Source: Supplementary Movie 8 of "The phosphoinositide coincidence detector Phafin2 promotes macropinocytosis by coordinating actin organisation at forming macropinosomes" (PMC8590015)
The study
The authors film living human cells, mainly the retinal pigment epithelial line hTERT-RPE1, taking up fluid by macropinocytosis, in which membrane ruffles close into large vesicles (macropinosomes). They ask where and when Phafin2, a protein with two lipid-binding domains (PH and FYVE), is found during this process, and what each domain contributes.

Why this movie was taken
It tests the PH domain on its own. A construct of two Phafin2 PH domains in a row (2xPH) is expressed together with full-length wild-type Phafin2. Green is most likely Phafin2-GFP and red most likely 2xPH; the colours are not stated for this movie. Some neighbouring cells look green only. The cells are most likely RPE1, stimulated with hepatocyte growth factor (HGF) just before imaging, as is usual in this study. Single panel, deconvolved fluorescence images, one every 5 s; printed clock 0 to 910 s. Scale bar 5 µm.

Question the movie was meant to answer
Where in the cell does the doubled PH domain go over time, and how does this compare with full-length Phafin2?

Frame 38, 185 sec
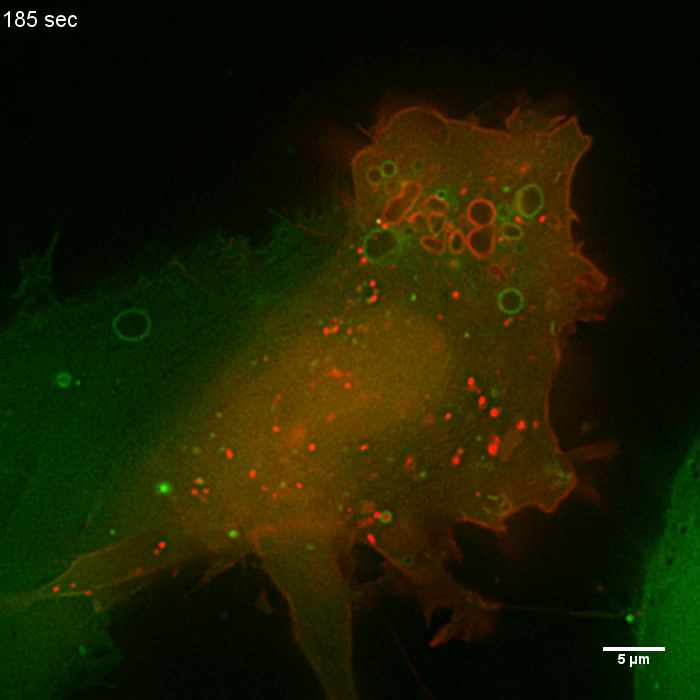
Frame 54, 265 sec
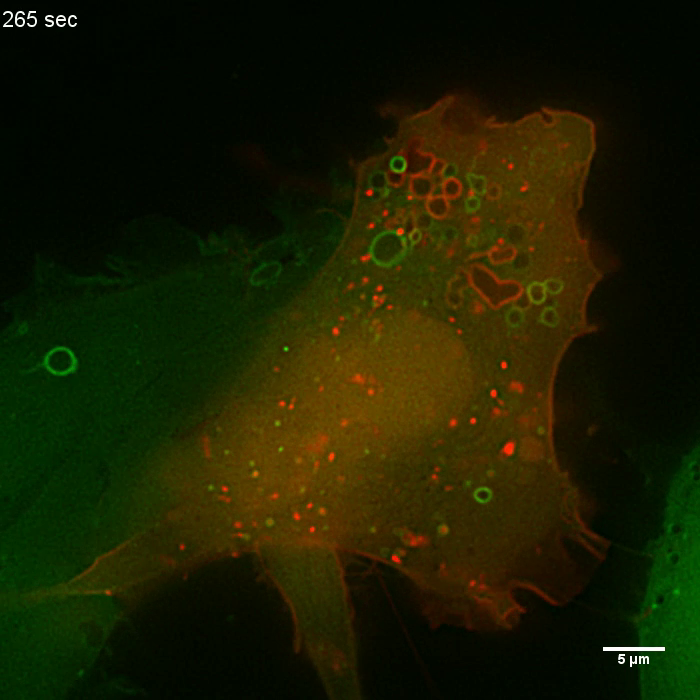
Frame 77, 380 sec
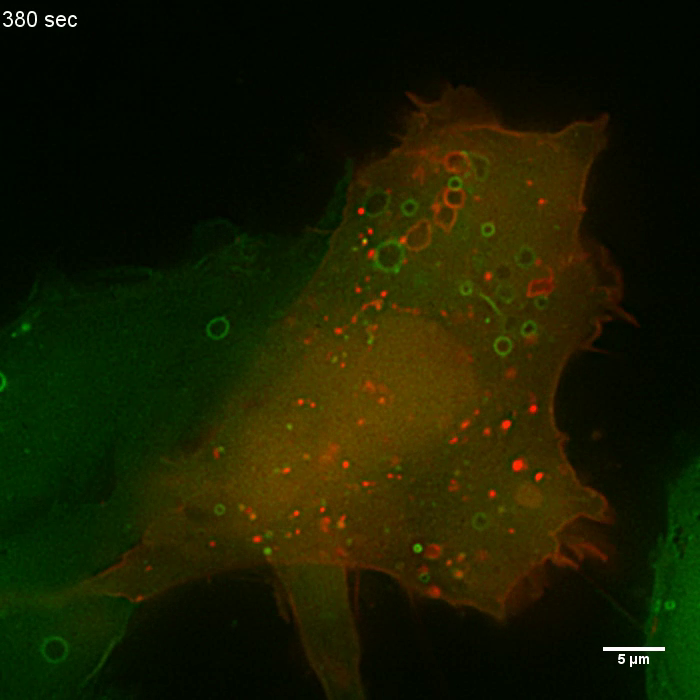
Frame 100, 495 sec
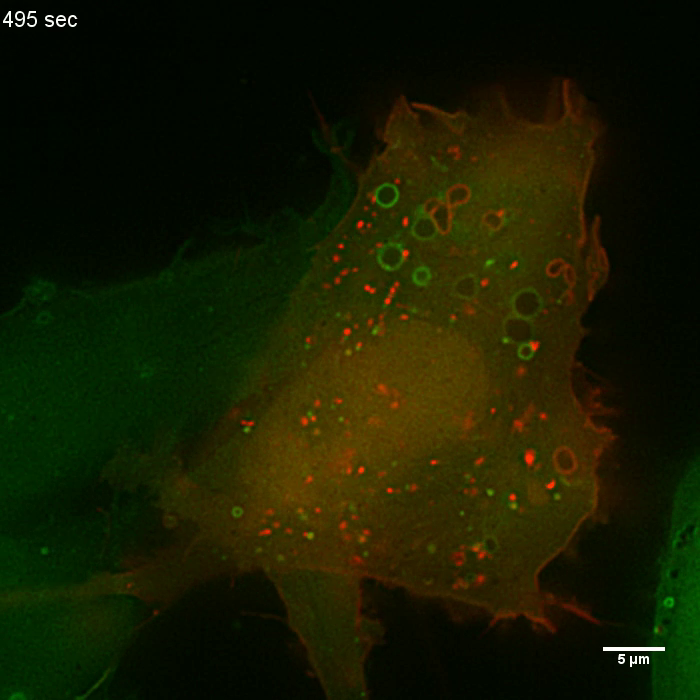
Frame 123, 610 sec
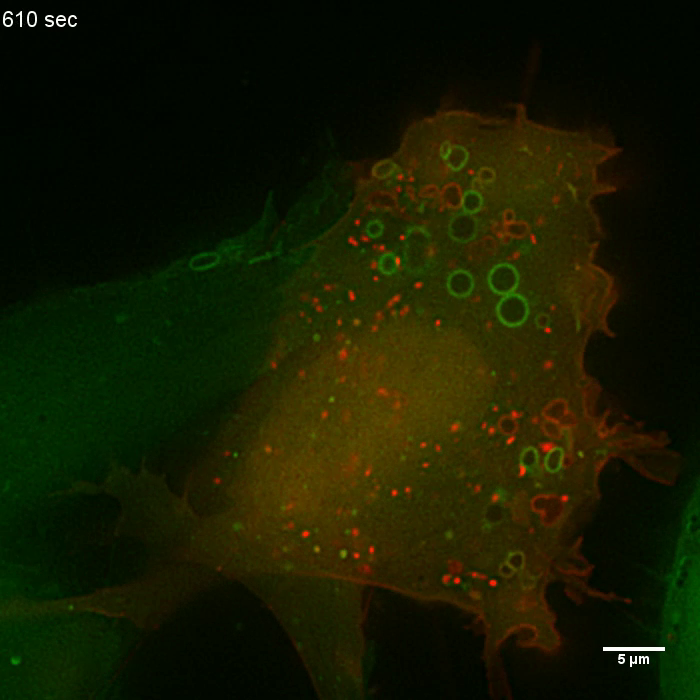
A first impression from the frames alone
A bare macropinosome gains a complete Phafin2 rim abruptly, then loses it and regains a faint one. Seen: the vesicle is a dark lumen without a rim at 310, 335 and 360 s. It has a full bright rim at 380 and 390 s, a faint rim at 415 s, mostly a dark lumen at 440 s, and a faint rim again at 465 s. The notes place the onset within one 5 s step. The lumen stays visible throughout, so focus drift alone is a poor explanation. Known: Phafin2 binds macropinosomes in an early burst and a later lasting phase. Inference: the early burst may be switched on by a threshold event such as sealing, a voltage or ion change, or fusion with a lipid-bearing carrier, and not by elapsed time or depth in the cell. This vesicle had already moved inward, so a burst here separates the trigger from position. It may alternatively be a second burst, since the compartment carried Phafin2 earlier at the edge.

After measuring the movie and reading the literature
A swallowed fluid vesicle gets coated twice
A fluid-filled vesicle that had probably already shed its first coat of the protein Phafin2 was suddenly coated all round again, within 5 seconds and about 6 micrometres inside the cell, lost that coat after about 35 seconds and survived; four other vesicles seem to be recoated too, but all four then collapsed.

What could not be tested comes first. The target has no sealing marker, lipid probe or z-stack, so why it is recoated is inference; and the link to its first coat failed one of two tracking tests.

Phafin2 normally visits a new macropinosome twice: a ~40 s burst just after sealing near the cell edge, typically one pulse, then a slow rise on the early endosome. The first reader noticed a vesicle that departs from this, and the pixels agree.

In the green-only neighbour one dark lumen stays essentially bare from about 285 to 375 s. At 380 s it has a complete rim, 42 grey levels above cytoplasm against 2 before, peaking at 58. The coat falls from 405 s and is nearly gone by 425 s; a slow rim then climbs to 24 by 470 s. The lumen is in plane throughout and the switch is not at the file's time jump, which lies at 122-123. The vesicle was then 6.4 µm from the edge.

It probably had an earlier burst. An edge ring at 245-270 s fades as its lumen becomes dark and moves in. Backward tracing reaches that ring; forward tracing goes astray at frames 59-60, where the lumen shows two minima. I put the link at about 70%.

It is not alone. In the co-expressing cell a vesicle loses its rim, stays faintly visible, regains a bright full ring with a tubule at frame 70, then shrinks. In Movie 5, where VPS34 is blocked, three vesicles go from ring to bare lumen to ring and collapse within a few frames. Those signals are weak against noise and one touches a bright neighbour, so they rest mainly on the images. In all, 5 candidates, of which 4 collapse and only the target survives. I found none in Movies 1, 2 and 13, incompletely viewed; Movie 3 was uninformative.

The collapses suggest renewed contact with the cell surface, which the paper raises for receding vesicles. The target would then have reconnected and resealed. Against this, the paper finds Phafin2 only after sealing, and red 2xPH, which marks plasma membrane and forming macropinosomes (Fig. 4b), rose little on case 2. A fresh lipid pulse on a sealed vesicle remains possible, as does a late first burst.

The reader's point that the trigger is separable from depth holds for this one vesicle. Voltage, ion or carrier-fusion triggers are untested. The paper's text and the figures viewed (1, 4, 5) report no repeat burst.

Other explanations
1. Late FIRST burst: the edge ring was another vesicle and this one an unsealed cup until 375 s. For: forward tracking fails at 59-60; Movie 2 shows bare lumens gaining Phafin2 abruptly; sealing precedes Phafin2 in the paper. Against: backward link and images; round lumen, no visible neck. About 25%.
2. Focus drift. Against: bare lumen in plane at 76, complete rim at 77, sharpness and intensity unchanged. Under 3%.
3. Vesicle swap at 76-77. Against: shift of 5 px (0.4 µm), no second lumen left. Under 4%.
4. Splice. Present at 122-123, not at 76-77. Under 2%.
5. Fusion with a Phafin2-bearing endosome. Against: complete even rim at once; a nearby bright dot (78-80) appears after onset and does not touch. About 5%.
6. Recoating as a mere optical result of collapse (shrinking membrane looks brighter). Possible for A, B, C, which collapse within 1-2 frames; not for the target, which stays about 20 px wide, nor readily for case 2, bright at full size for several frames.

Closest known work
Nearest, opened: PMC8590015 (source). Same: short early burst, slow later phase, VPS34-independent burst, collapse with possible reconnection. Left as new: a second short burst on one vesicle, away from the edge, and recoating just before collapse.
Opened, passages only: PMC8325962, JIP4 and Phafin2; biphasic again, no repeat burst in those passages.
Not opened, abstract opening only: PMC8355319 (PI3K and sealing by light sheet), PMC2726762 (transient Rab21 on macropinosomes). Actin flashes on phagosomes, a recalled parallel, were searched without finding the relevant paper, so this is only a lead. Four searches were made.

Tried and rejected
First ring tracker lost the vesicle after frame 90; seeded refinement used instead, frame 97 failed. First detector run gave no output; the lighter one ranked 69-70 first and the target second. Simultaneous hits at 122-123 rejected as a time gap. Of 8 sudden-ring hits inspected in the main movie, 6 were coated rings drifting into place or edge movement. Detector hits in Movies 3 and 13, and two in Movie 2, were blobs or moving edges. A large Movie 2 vesicle (frames 55-80) and a large vesicle in the target's own cell had one burst and no repeat. Forward tracking from the edge ring failed at 59-60. Automatic crest values in Movie 5 only weakly support A and B. No frequency of recoating among all macropinosomes was measured.

